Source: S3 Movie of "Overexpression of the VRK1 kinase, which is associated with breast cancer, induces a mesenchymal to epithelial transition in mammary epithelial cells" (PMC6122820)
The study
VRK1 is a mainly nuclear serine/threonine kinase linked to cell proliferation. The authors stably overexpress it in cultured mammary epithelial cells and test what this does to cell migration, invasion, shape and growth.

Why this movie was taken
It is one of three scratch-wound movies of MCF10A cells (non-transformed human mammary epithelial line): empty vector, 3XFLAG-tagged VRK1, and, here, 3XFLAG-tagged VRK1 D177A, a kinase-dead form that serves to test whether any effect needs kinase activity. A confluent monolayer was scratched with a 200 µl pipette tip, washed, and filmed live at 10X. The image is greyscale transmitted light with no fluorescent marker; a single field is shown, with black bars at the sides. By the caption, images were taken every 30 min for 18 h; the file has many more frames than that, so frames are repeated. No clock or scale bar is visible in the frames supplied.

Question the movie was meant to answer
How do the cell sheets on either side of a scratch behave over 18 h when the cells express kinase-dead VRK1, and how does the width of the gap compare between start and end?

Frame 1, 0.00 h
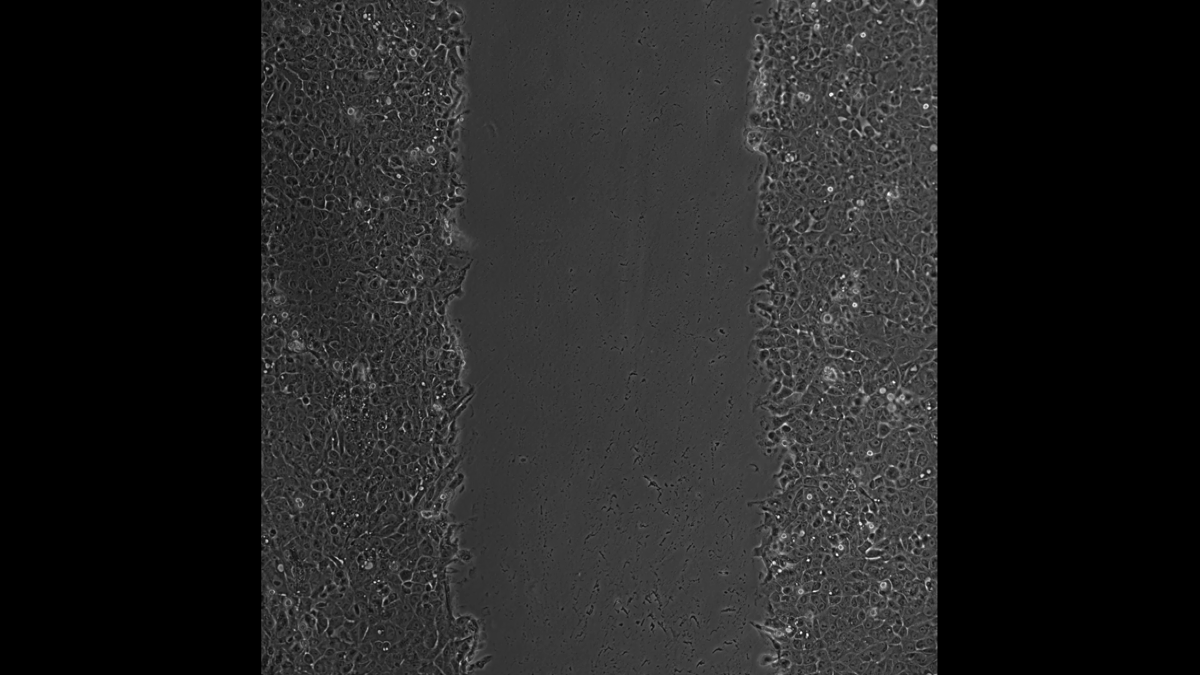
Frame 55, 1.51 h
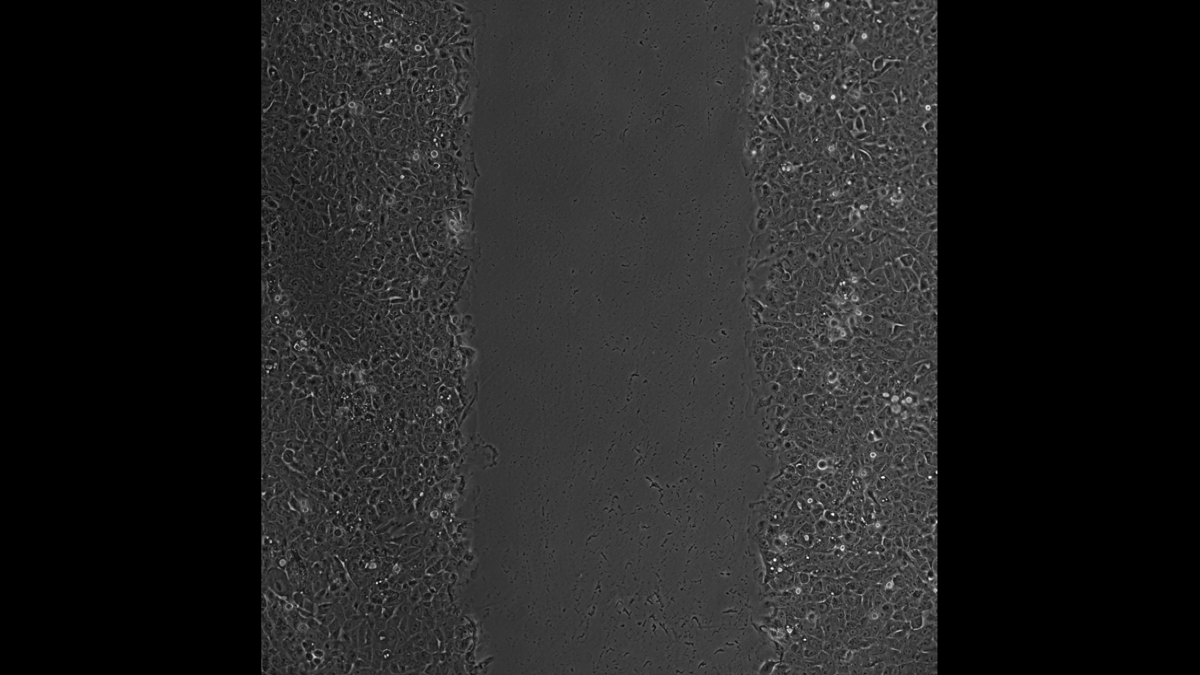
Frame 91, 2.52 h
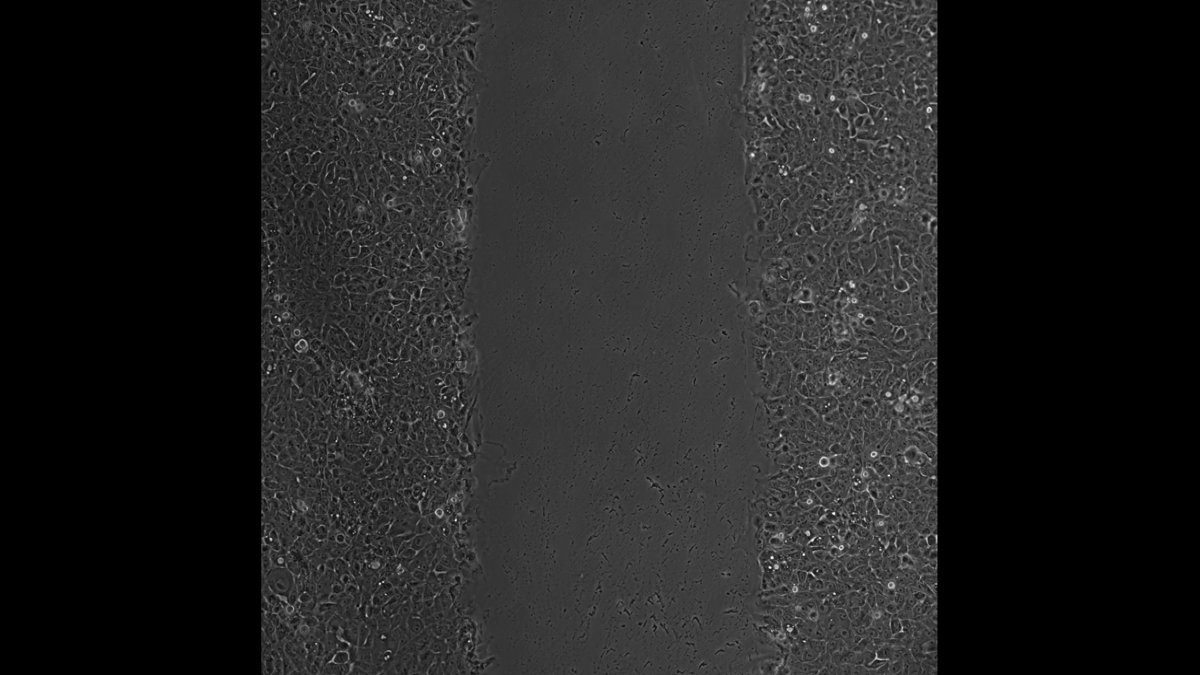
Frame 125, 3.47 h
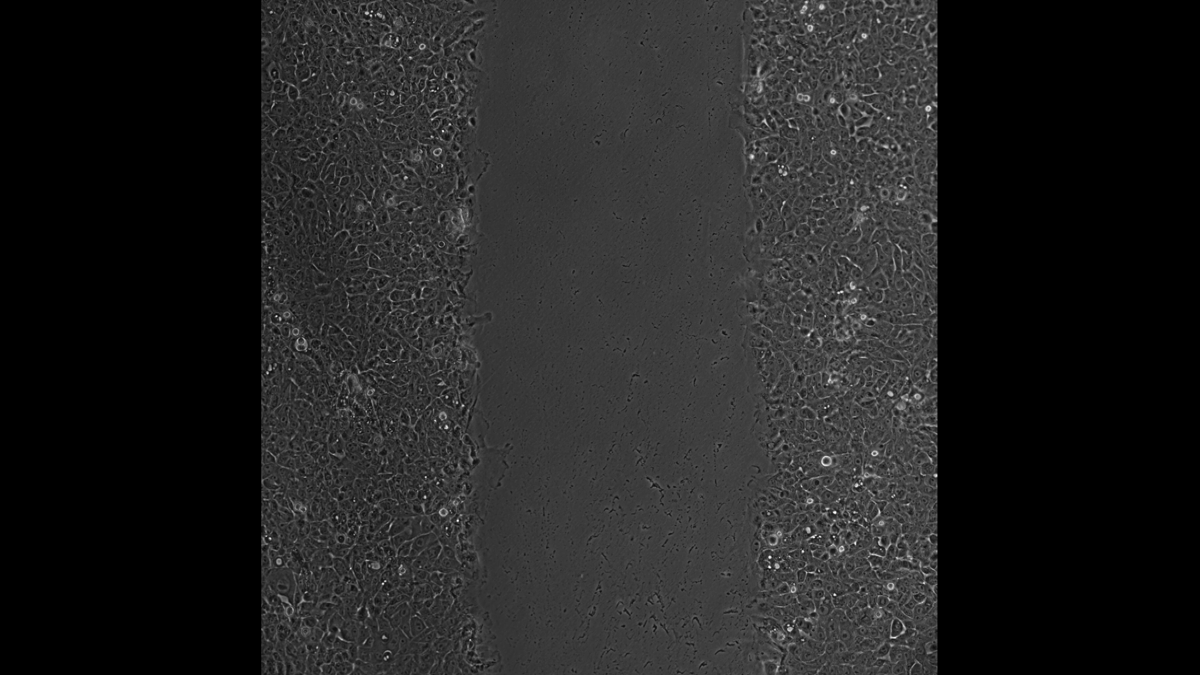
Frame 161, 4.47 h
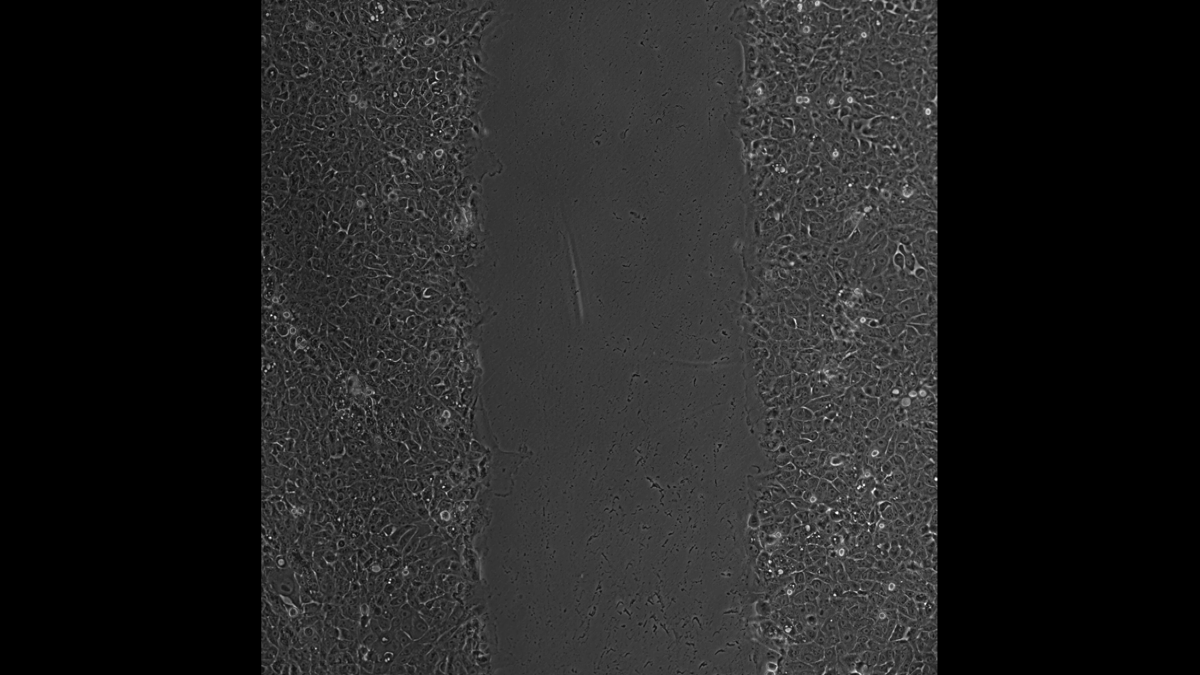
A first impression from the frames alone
The same wound is deposited under two genotypes. From the earlier comparison recorded in the notes, not from these frames alone: the empty-vector movie shows an overlapping field of this wound, cell for cell. At least one caption must therefore be wrong or the two are not separate conditions. This undercuts using the pair to decide whether kinase activity is needed for any migration effect.

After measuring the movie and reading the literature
One wound filmed twice under two genotype labels
The movies labelled "empty vector" and "kinase-dead VRK1" show the same scratch in the same dish at the same 36 time points, filmed from two neighbouring positions. The journal corrected the matching still pictures in 2024, but the correction text does not mention the movie.

A scratch assay compares how fast epithelial sheets close a gap. The kinase-dead D177A line tests whether slowed closure by VRK1 needs its enzyme activity, so it matters that the D177A and vector movies show different cells.

They do not. Each holds 36 real images. In 36 of 36, the D177A movie lies on the vector movie with one constant shift, 110 pixels vertically and 25 horizontally, correlation 0.93 to 0.95 over the shared four fifths of the field. The match is specific in time: it drops to 0.28 one step away, just as within one movie. The wild-type VRK1 movie matches neither in any orientation or lag tried, while the method still finds the true overlap with 15 rows left.

This is not a copied file. Each movie has a strip absent from the other (4 of 4 time points), and floating debris lies in different places at the same nominal time (frames 225 and 243). They are separate exposures of neighbouring positions. The Methods say four fields along the wound edge were filmed. The simplest account, an inference, is that a second field of one dish received the other genotype's label during assembly. A shading test that might have shown the stage move did not decide.

By eye, the same pair appears in the original Fig 2A. In July 2024 the authors published a Correction stating that the two D177A images there are incorrect. This points to the D177A label as the wrong one, though pixels cannot tell genotype. The Correction text gives no cause and mentions no movie.

The consequence is limited. This pair of movies cannot show that kinase activity is needed, because one wound filmed twice must close alike. The biological claim is not refuted: single-cell tracking (Fig 1C, n = 90 cells) is a separate D177A assay, and Fig 2B reports four images. The IncuCyte panels and all three supplementary figures lack D177A, so Fig 2A-B is the only sheet-migration test of it that I found. Whether Fig 2B used the wrong dish, or overlapping fields, is untested; it needs original files and stage coordinates.

The first reader was right about observation and consequence. It is a documentation error whose still-image form is already corrected; what remains is that S3 Movie should be checked and relabelled or replaced. Shifted overlaps are a well-described class. There is no new biology.

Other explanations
1) Two dishes that only look alike: excluded by the match at 36 of 36 time points and the S2 control, <0.1%. 2) Digital copy or crop of one recording: against, unmatched strips on both sides at 4 of 4 time points and different debris, <2%; both being crops of one larger mosaic would still need two exposures, given the debris. 3) Fixed optical pattern or dirt driving the match: against, it sits at a large shift and decays with time lag as cells move, <0.1%. 4) S1 is mislabelled and both show D177A cells: pixels cannot exclude it; the Correction replaces the D177A row, about 10%. 5) One divided or mixed dish with both genotypes: Methods do not suggest it, and shared cells would still carry two labels, <1%.

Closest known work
Nearest: PMC11257264 (opened), the 2024 Correction to this same paper: the two D177A images in Fig 2A are incorrect and the figure is replaced. Same: it concerns the pictures that duplicate this wound. Left over: it gives no reason and names neither the overlap nor S1/S3 Movies; the registration of the movies is what is added here. PMC4641412 (opened): erratum for scratch pictures used for two treatments as a placeholder; same kind, exact reuse instead of neighbouring fields. PMC4941872 (opened): survey of duplicated images; shifted images with a region of overlap were the largest class, 356 of 782 problematic papers. PMC9594900 (abstract only): correction with a duplicated scratch-assay panel.

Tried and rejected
Shading test (does the dark left side follow camera or sample?) did not decide: 0.984 in camera frame, 0.994 in sample frame; if anything it leans to the sample, so it gives no support for a stage move. Local-difference count: 3 of 36 time points showed none, so debris cannot prove separate exposures at every time point. Automatic gap area: S1 and S3 start at 34.0% and 34.8% of field and read 98.6% and 98.7% closed at 17.5 h, S2 about 75%; substrate marks break the mask and the narrow late gap is undercounted, and the S2 value is above the paper's roughly 50%, so absolute values are not used. Quantitative registration of Fig 2A was not possible, as figure files are not in the sandbox. First rotation control returned no output and was repeated.

